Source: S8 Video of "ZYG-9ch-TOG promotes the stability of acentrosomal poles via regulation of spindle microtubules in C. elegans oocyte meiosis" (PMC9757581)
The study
The authors tag ZYG-9 with an auxin-inducible degron and GFP in worms expressing the TIR1 ubiquitin ligase in the germline, so that adding auxin targets it for degradation. They test what ZYG-9 does in oocyte spindles, which have no centrosomes.

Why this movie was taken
It tests acute auxin treatment on a one-poled spindle. The oocyte is metaphase-arrested and treated with klp-18(RNAi); without the kinesin KLP-18, microtubule minus ends gather into a single pole instead of two. It was dissected into medium containing 100 µM auxin and filmed straight away. Both panels show the same spindle in greyscale: left, mCherry::tubulin (microtubules); right, degron::GFP::ZYG-9. Chromosomes are not labelled. Frames are maximum projections of confocal z-stacks (1 µm steps), typically taken every 15-30 s; the printed clock (min:sec) runs from 00:00 to 14:00. Scale bar 5 µm. A separate movie shows the control without auxin.

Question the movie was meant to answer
Over time in auxin, what happens, if anything, to the tagged ZYG-9 signal and to the organisation of the monopolar spindle?

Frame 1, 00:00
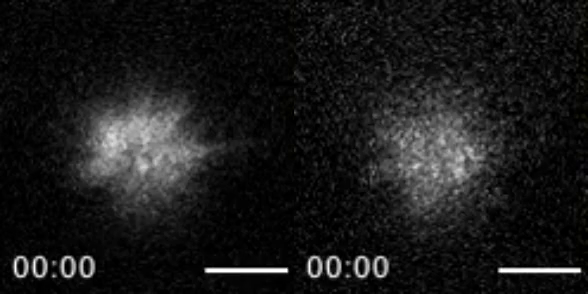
This spindle is built without centrosomes. In C. elegans oocytes, microtubules are sorted by motors such as KLP-18, which pushes minus ends outward to be gathered into two poles. With KLP-18 depleted, minus ends are instead expected to converge on one central pole, with plus ends outward and the chromosomes held around it, alongside the bundles (PMC4481507). ZYG-9 belongs to the ch-TOG/XMAP215 family, whose members bind tubulin through TOG domains and in other systems speed microtubule growth. In worm oocytes it concentrates at spindle poles and is diffuse on the rest of the spindle (PMC9851561). Auxin lets TIR1 mark the degron-tagged protein for the proteasome, so the test is whether an already built pole still needs ZYG-9.

At time zero the oocyte holds one compact microtubule mass, roughly 7-8 µm across, with no second pole, as expected without KLP-18. Tubulin is uneven within it: dense patches surround dimmer gaps, some of which may be unlabelled chromosomes, and one thin bundle extends outward. Degron::GFP::ZYG-9 is still present across the same region, so depletion is not complete. It is brightest broadly over the middle and slightly weaker on the side of the densest tubulin, but it forms no sharp focus. The projection flattens the spindle, so I cannot place the pole confidently. This is the baseline for judging loss.

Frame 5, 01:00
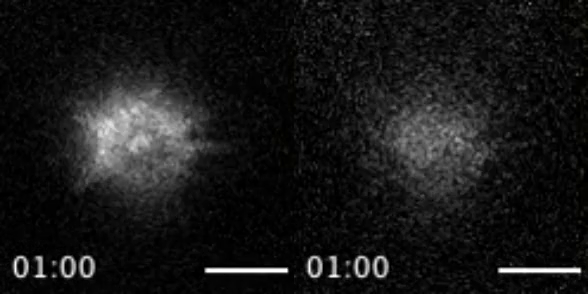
Tagged ZYG-9 is already being lost, while the microtubule array it sits on holds together. Degron::GFP::ZYG-9 over the spindle has fallen to about two-thirds of its starting level, but it still marks the same region. Tubulin has not fallen at all, so the spindle drifting out of focus is an unlikely cause. Bleaching explains only part of it: in the no-auxin control monopole the same signal keeps nearly nine-tenths at this time. Auxin-driven degradation within the first minute is the best explanation.

The microtubules remain in one mass of similar size, now rounder, with a central tubulin patch partly ringed by dimmer gaps and a denser rim on one side. Remaining ZYG-9 is more weighted toward the middle of the array than tubulin is, without a sharp spot, which fits a broad central pole. The outward bundle has become shorter and fainter, which ordinary microtubule turnover or movement out of the imaged volume could explain.

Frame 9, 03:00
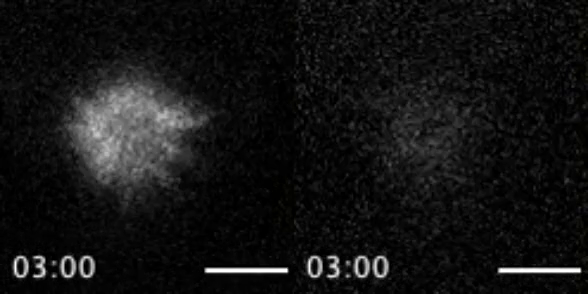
Most of the tagged ZYG-9 is now gone from the spindle, and the microtubules rearrange without collapsing. Degron::GFP::ZYG-9 is down to about half by 01:30 and a quarter by 03:00, while the tubulin mass keeps its size and its total signal. The no-auxin control monopole still has almost nine-tenths of its ZYG-9 signal at 03:00, so this is protein destruction rather than bleaching or focus drift.

The array's outline is less round: a tapered microtubule wedge appears by 01:30 beside the earlier thin bundle and persists, so it is more than flicker. The small central tubulin patch, still distinct at 01:30, is no longer recognisable by 03:00, and the centre is now marginally dimmer than the edge. That does not show a pole coming apart. Rotation of the spindle under projection could hide the patch and bring a bundle into profile, and the control array also changes outline and shifts its dense patches from frame to frame with its ZYG-9 intact. The wedge and the missing patch are therefore within what an undisturbed monopole does.

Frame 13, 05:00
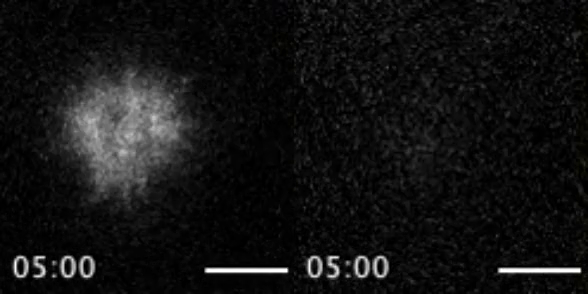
The microtubule array now persists with almost no detectable tagged ZYG-9, and it keeps remodelling instead of falling apart. Degron::GFP::ZYG-9 falls from about a quarter of its starting level to less than a tenth by 05:00, whereas tubulin dims only slightly as the mass broadens a little, leaving its total signal unchanged. The bulk of these microtubules therefore does not depend on high ZYG-9 levels, at least over these minutes.

Their arrangement is still changing. The tapered wedge shortens after 03:30 and is gone by 05:00, while a broad, frayed lobe of bundles emerges on another side by 04:00 and persists. Tubulin in the centre is again at least as bright as near the edge from 04:00 to 05:00, and a compact spot sits near the middle at 04:30, so the dimmer centre of 03:00 was brief. Dense patches scattered around dimmer gaps, perhaps chromosomes, are also present in the no-auxin control. These shifts fit turnover, bundle movement and slow rotation; nothing here shows minus ends being released from the pole.

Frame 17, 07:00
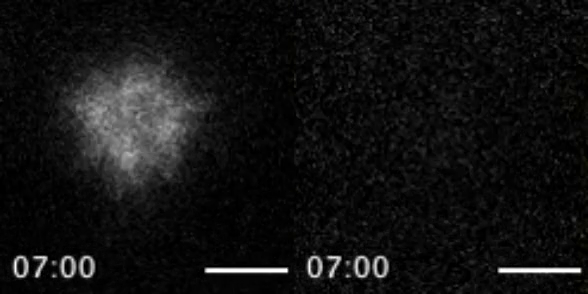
The oocyte now maintains its microtubule mass with tagged ZYG-9 at the edge of detection: the last trace over the spindle, about a twentieth of the start at 05:30-06:00, sinks into background by about 06:30-07:00. In the no-auxin control four-fifths remains at 07:00. Tubulin in worm oocyte spindles turns over with a half-time of about 11 seconds (PMC11398696), so unless ZYG-9 loss slows that greatly, this array is being rebuilt continually rather than merely left over. Its size changes little. Tubulin brightness dips by about a fifth as the array spreads slightly, with little change in total signal, so there is no sign of polymer loss.

The internal pattern keeps shifting. Microtubules partly surround a dim gap at 05:30, are spread more evenly by 06:30, and form a small dense spot near one tapered edge at 07:00, too new to interpret. The frayed lobe blurs into this blunt taper, so it was less lasting than I suggested. On average the centre is about as bright as the edge. Such shuffling also occurs in the no-auxin control, so it is not evidence that minus ends have been let go; without a pole marker tubulin alone cannot locate them.

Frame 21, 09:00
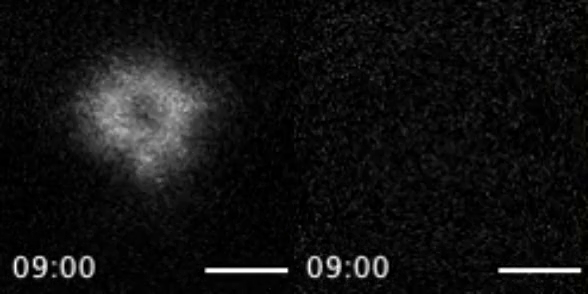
The microtubules now surround a tubulin-poor centre. A dim gap opens by 07:30, partly fills at 08:00, then is clear at 08:30 and 09:00, about 1.5-2 µm across and ringed by denser tubulin. It is tempting to read this as the pole opening, but a monopole in these oocytes is not a point. In a companion auxin-treated monopole carrying the pole protein GFP::ASPM-1, tubulin forms the same kind of ring around a dim centre while ASPM-1 stays in one broad cluster, about 4 µm across and with dark gaps of its own. A view into such a cluster would give this pattern without any loss of the pole. Unlabelled chromosomes could also exclude microtubules, though metaphase bivalents on monopoles usually sit away from the pole (PMC4481507).

The taper has lasted through these two minutes on the same side, and dense tubulin recurs near it, so it is steadier than the flickering patches I described; it is probably a bundle group. Tagged ZYG-9 stays undetectable, while the mass keeps roughly its size and brightness, so most polymer persists and the array remains a single unit.

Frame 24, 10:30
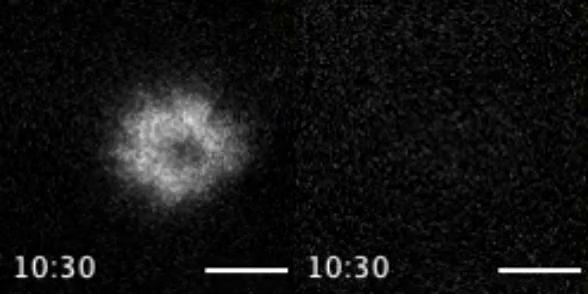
The microtubules keep their hollow arrangement as one coherent array. The tubulin-poor centre is stretched out and about 2 µm wide at 09:30, partly refilled with scattered tubulin at 10:00, and again a clear, slightly off-centre gap of about 2 µm at 10:30, within a broad, uneven ring. Its return makes it a real feature of this view of the array rather than noise. It is deeper than in the no-auxin control, but that array is seen from another side and is a single spindle. Because ring-like tubulin also surrounds an unbroken ASPM-1 cluster in the companion auxin-treated monopole, the gap does not show that minus ends have separated. One bivalent lying there could exclude microtubules too.

The taper I called steadier frays into short tips by 09:30 and is gone by 10:00; bundles on another side jut out at 10:00 and are blunter by 10:30. The whole array shifts about 3 µm, mostly in the last minute, probably carried by cytoplasm or oocyte movement, and may turn as it moves. With ZYG-9 still undetectable, the array keeps its size and looks brighter, perhaps from better focus, giving no sign of net polymer loss.

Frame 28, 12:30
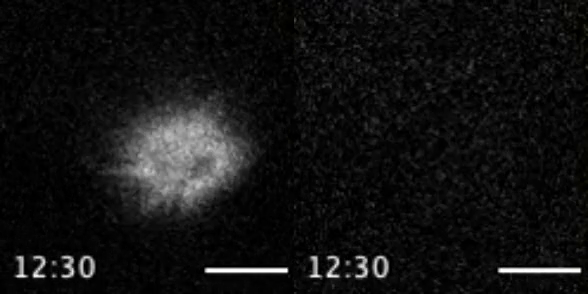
The microtubules are still rearranging, and the hollow itself proves changeable. The tubulin-poor centre stays open, about 2 µm wide, at 11:00 and 11:30, within a nearly continuous ring. Tubulin then splits it into smaller gaps by 12:00 and covers most of it by 12:30, leaving one small off-centre gap, so that the centre is again as bright as the edge. A hollow that closes within a minute, while the array keeps its size, is not what lasting loss of a pole predicts. Viewing angle is a simple explanation, since a ring, shell or cup of microtubules that tilts would look filled in projection; rapid microtubule turnover could also fill it.

A taper forms by 11:30 and is blunter by 12:30, when a thin bundle about 3 µm long projects from the opposite side. Growth, sliding or rotation into view could produce it within 30 seconds, and a similar bundle existed before ZYG-9 was lost, so it is not itself a depletion effect. The brighter spot at its base is too brief to call a pole. Tagged ZYG-9 remains undetectable, while most polymer persists.

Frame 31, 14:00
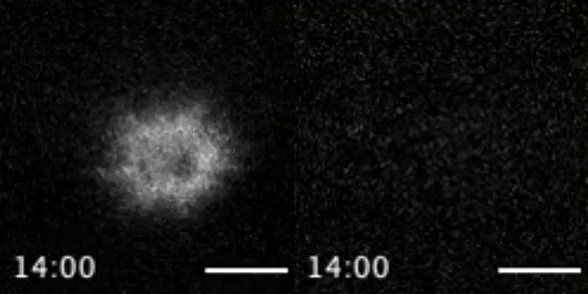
The microtubules end the movie as one ring-like array, still monopolar in the sense that no second pole has formed, 14 minutes into auxin. The diffuse filling at 12:30 was not lasting: the small off-centre gap survives, as a dim crescent inside a denser rim at 13:00, and is clear again at 13:30 and 14:00, about 1-1.5 µm wide. A smaller gap beside it reappears by 14:00. Such gaps are about the size of a bivalent, so chromosomes may exclude tubulin there, but the ASPM-1 cluster of an intact monopole also contains gaps.

The thin bundle is gone by 13:00; another tip, on the same side but nearer one corner, juts out through 13:30 and has retracted or turned away by 14:00.

Overall, tagged ZYG-9 falls to a quarter in three minutes and to background by about six and a half, while the control keeps about 60% of its signal even at 14:00. The array keeps its size and its tubulin, and neither breaks apart nor becomes bipolar. This supports a monopole that stays organised after ZYG-9 is lost, in line with the companion auxin movie in which ASPM-1 remains a single cluster.

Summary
This oocyte spindle has no centrosomes. Without KLP-18, microtubule minus ends are expected to gather at one central pole, with plus ends outward. At 00:00 the oocyte holds one tubulin mass about 7-8 µm across, with degron::GFP::ZYG-9 spread through it. Auxin should let TIR1 send tagged ZYG-9 to the proteasome. The signal is about two-thirds of its start at 01:00, a quarter at 03:00, under a tenth at 05:00, and at background by about 06:30. The microtubules do not disassemble with it: the mass stays about the same size and keeps its total tubulin signal. Its internal pattern keeps changing. A small central tubulin patch fades after 01:30, the centre is filled again at 04:00-05:00, and from 07:30 a tubulin-poor centre opens and partly refills, clearest at 09:30-11:30. At 14:00 the array is ring-like, with small off-centre gaps. The no-auxin control also shifts its patches and outline, and a companion auxin-treated monopole shows a similar ring of tubulin around a single, unbroken ASPM-1 cluster. The monopole therefore most likely stays organised without ZYG-9.

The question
The movie answers the first half clearly: tagged ZYG-9 is lost from the spindle (00:00, 03:00, 07:00). Tubulin persists, so focus drift does not explain this, and the no-auxin control keeps almost nine-tenths of its signal at 03:00 and about 60% at 14:00, so bleaching does not either. Degradation is the cause. For the second half, no disruption of the monopole is established. The array stays single, keeps its size and tubulin, and neither collapses, breaks up nor becomes bipolar (00:00, 07:00, 14:00). Its hollow late appearance could suggest an opened pole, but the companion ASPM-1 movie shows that pattern with the pole intact. By contrast, bipolar spindles given auxin in the same study visibly lose pole organisation. ZYG-9 is thus probably dispensable for holding an already built monopole together, though this movie alone has no pole or chromosome marker and shows one spindle.

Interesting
1. The pole of a monopole tolerates ZYG-9 loss although bipolar poles split or fragment after it. ZYG-9 may be needed where KLP-18 and overlapping midspindle bundles push poles apart, rather than for gathering minus ends; dynein, whose removal does break monopoles (PMC8963883), could suffice here. Confidence is moderate that the difference is real, low on why. Removing KLP-18 from bipolar spindles already lacking ZYG-9, with ASPM-1 marked, would test whether pole integrity returns.

2. The microtubules keep their mass without detectable ZYG-9, although its relatives promote growth. In worm oocytes, earlier ZYG-9 loss is reported to raise microtubule levels (PMC9851561), so polymer loss need not be expected; here the total changes little. I am confident of the persistence, not the mechanism. Tubulin photobleaching recovery and EB-protein tracking, with and without auxin, would measure turnover and growth.

3. The centre becomes tubulin-poor from 07:30, more so than in the no-auxin monopoles, and the companion auxin monopole shows this too while its ASPM-1 cluster stays whole. Losing ZYG-9 might thin or loosen microtubules inside a pole that still holds, or the spindles may simply be seen from different sides. Confidence is low, with one spindle per case. Three-dimensional imaging of many monopoles with ASPM-1 and histone markers, comparing only pole-on views, would separate these.

